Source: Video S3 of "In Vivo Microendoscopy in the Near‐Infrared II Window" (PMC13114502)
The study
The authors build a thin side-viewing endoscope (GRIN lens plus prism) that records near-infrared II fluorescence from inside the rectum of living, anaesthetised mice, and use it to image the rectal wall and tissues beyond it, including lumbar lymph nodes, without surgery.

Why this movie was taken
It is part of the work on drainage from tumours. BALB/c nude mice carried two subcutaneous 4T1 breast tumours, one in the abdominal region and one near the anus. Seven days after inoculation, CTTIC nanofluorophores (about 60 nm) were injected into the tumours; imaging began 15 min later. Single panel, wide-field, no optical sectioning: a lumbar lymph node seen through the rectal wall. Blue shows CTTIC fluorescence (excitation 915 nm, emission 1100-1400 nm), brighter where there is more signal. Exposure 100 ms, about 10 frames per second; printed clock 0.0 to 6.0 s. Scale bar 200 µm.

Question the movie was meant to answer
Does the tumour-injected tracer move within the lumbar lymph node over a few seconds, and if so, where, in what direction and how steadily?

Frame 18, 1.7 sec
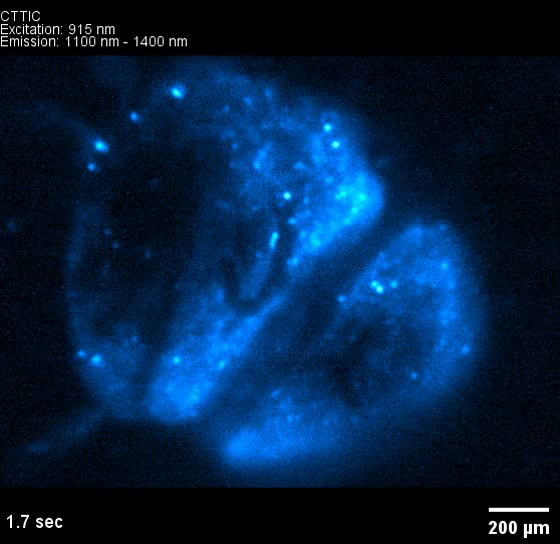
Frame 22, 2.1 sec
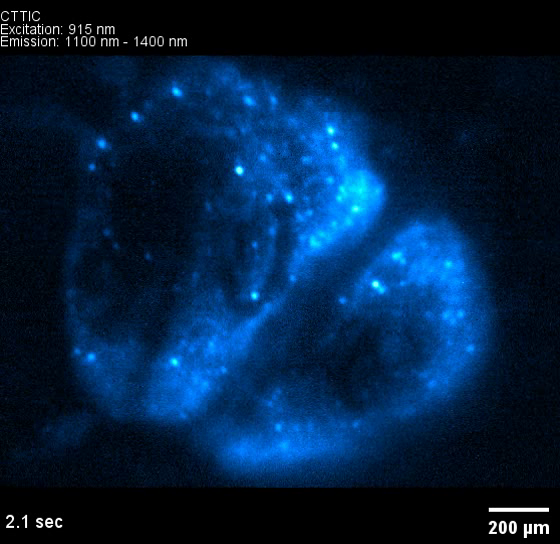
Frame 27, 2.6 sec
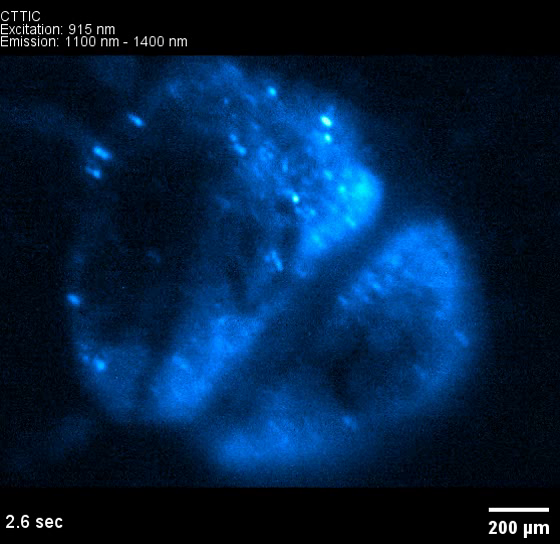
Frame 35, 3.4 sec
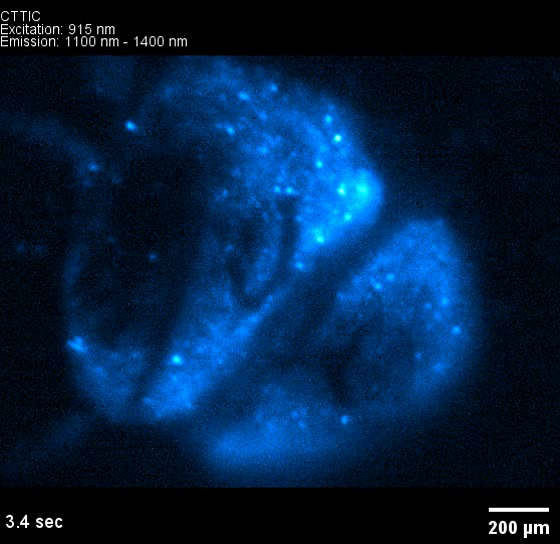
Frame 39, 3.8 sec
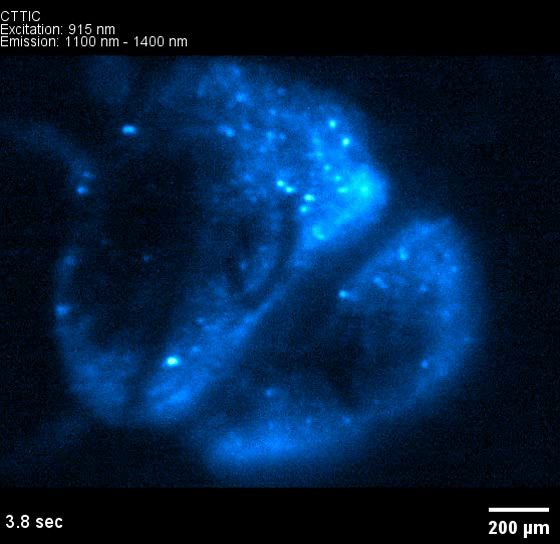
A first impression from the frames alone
One member of a fixed-looking pair may leave down the strand, return to its partner, and leave again. Seen: at 0.6-0.9 s two puncta sit side by side at the strand's upper end. From about 1.0 s the one nearer the dark interior leaves along the strand toward the oblique cleft while its partner stays. A punctum retraces that path from about 2.3 to 3.2 s. By 3.4-3.6 s a pair with similar spacing is back at the upper end and remains to about 4.8 s. From 5.6 to 6.0 s the member on the same side leaves again by about 60 µm, with its partner again staying. The notes describe three runs but not the re-formed pair or the repeated departure from one site. Inference: one clump or labelled cell may shuttle in a blind or slowly flushed sinus, so lymph there would oscillate with little net transport. Identity is insecure across the 2.1-2.3 s and 3.2-3.4 s jolts, and in the last link before the pair re-forms. Three different objects passing the same branch point remain possible.

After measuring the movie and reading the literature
Bright lymph speck goes out, returns, leaves again
In one movie of a tumour-draining lymph node in a live mouse, a bright tracer speck, probably but not certainly the same one throughout, runs about a third of a millimetre down a narrow channel, comes back within three seconds and sets out again; the authors already mark its trip out and back.

The limits come first. This is one speck at one site in one movie, seen for 1.3 cycles. Whether it is one object throughout cannot be settled at ten frames per second without depth sectioning, and nothing here tests the cause.

The question was whether one of two neighbouring bright specks leaves down a narrow strand of a tumour-draining node, returns to its partner and leaves again. The positions say yes. With the upper lobe held still, the speck starts about 40 µm from its neighbour. From 0.9 s it runs down the strand, pauses near 170-180 µm on the path, and is at 317 µm at 2.0 s and about 435 µm at 2.1-2.2 s. A speck is back at 67 µm by 3.4 s and rests near 60 µm until 4.5 s. It creeps to 95 µm by 5.4 s, then reaches 172 µm by 6.0 s. The strand shifts by only a few pixels, so this is transport.

Identity is the weak part. Four single-frame hops of 66-116 µm fall at or near jolts. Apart from the mover, bright specks occupy the strand in only 2 of 61 frames, but these are frames 24 and 25, at the turn. Sudden appearances in the lobe also cluster at the jolts, 8 of 13, some being the mover itself. Brightness cannot help: 66% of 210 bright specks share its range. The order in which positions empty and fill favours one object. I give 0.6 for the out-and-back and 0.5 for all three legs.

The staying partner is not secure. Its place persists, but its light drops about five-fold in frames 30-32 while the mover stays bright, it is lost in frame 33, and at frame 7 it shifts and brightens. A lodging site is the safer description.

The driver is open. Sharpness beats at about 1.7 Hz, probably breathing, against a 4.3 s repeat. A blind sinus with little net flow is not shown. Video S2 mainly shows one-way streams, though it has reversals too (1 of 215 tracks against 3 of 113).

The source paper has the core. Its text and caption report reversals, and Figure 4h circles what appears to be this speck going down and coming back. Figure S4 shows the same view only for spot width. Outside it, the nearest paper I opened, on lung lymphatics (PMC11837973), concerns vessels and not nodes. What remains is a measured track and one further departure after the last panel.

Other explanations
1. Different objects make the outward and return runs. For: hops at jolts, a second punctum on the strand in frames 24-26, sudden appearances clustering at jolts, non-specific brightness. Against: otherwise single bright trace, matched emptying and filling. About 0.32.
2. A branch point where different objects lodge in turn. For the partner about 0.5: it fades about five-fold and recovers, and shifts and brightens at frame 7. For the mover it overlaps with rival 1.
3. Tissue motion, breathing or alignment error. The jolts are real, but the punctum moves hundreds of µm relative to the strand. Below 0.03.
4. Fixed spots brightening in turn. A recurring spot exists near (276,162), but the mover takes many intermediate positions with streaks. About 0.04.
5. A crawling cell. 200-300 µm/s is far above cell crawling (established knowledge). Below 0.01.

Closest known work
PMC13114502 (source, opened): nearest. Same movie, same reversal, apparently the same punctum. Left as new: a measured trace, the second departure, and doubt about the partner.
PMC11837973 (opened, selected passages): nearest outside the source. Mouse lung collecting lymphatics open and close their valves with ventilation, and leukocytes are tracked in lymph. Same: live tracking of objects in lymph, breathing-linked. Differs: lung vessels, not a node; the passages read do not describe an out-and-back run.
Not opened, abstracts only: PMC6650476 (model; open lymphatic valves allow some backflow), PMC11141778 (model of cells in a contracting valved lymphatic), PMC12148206 (phasic contractions, retrograde contraction waves), PMC11554713 (steady lymph node flow model).

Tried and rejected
- One global shift left the upper lobe several px off; local registration used. A first script failed.
- Node-wide synchrony: median velocities in six regions were mostly 0-2 px/frame and mixed; rim timing differs. Not claimed.
- Breathing as sole driver: about 1.7 Hz, too fast, although sharpness dips are also irregular.
- Brightness as identity: fails, 66% of 210 bright puncta share the range.
- Sudden-appearance test: went partly against one object, as appearances cluster at the jolts; probabilities lowered from 0.68 and 0.6 to 0.6 and 0.5.
- Comparison with S2 by automatic tracker: weak.
- Not possible here: higher frame rate, longer recording, labels of distinct colour.

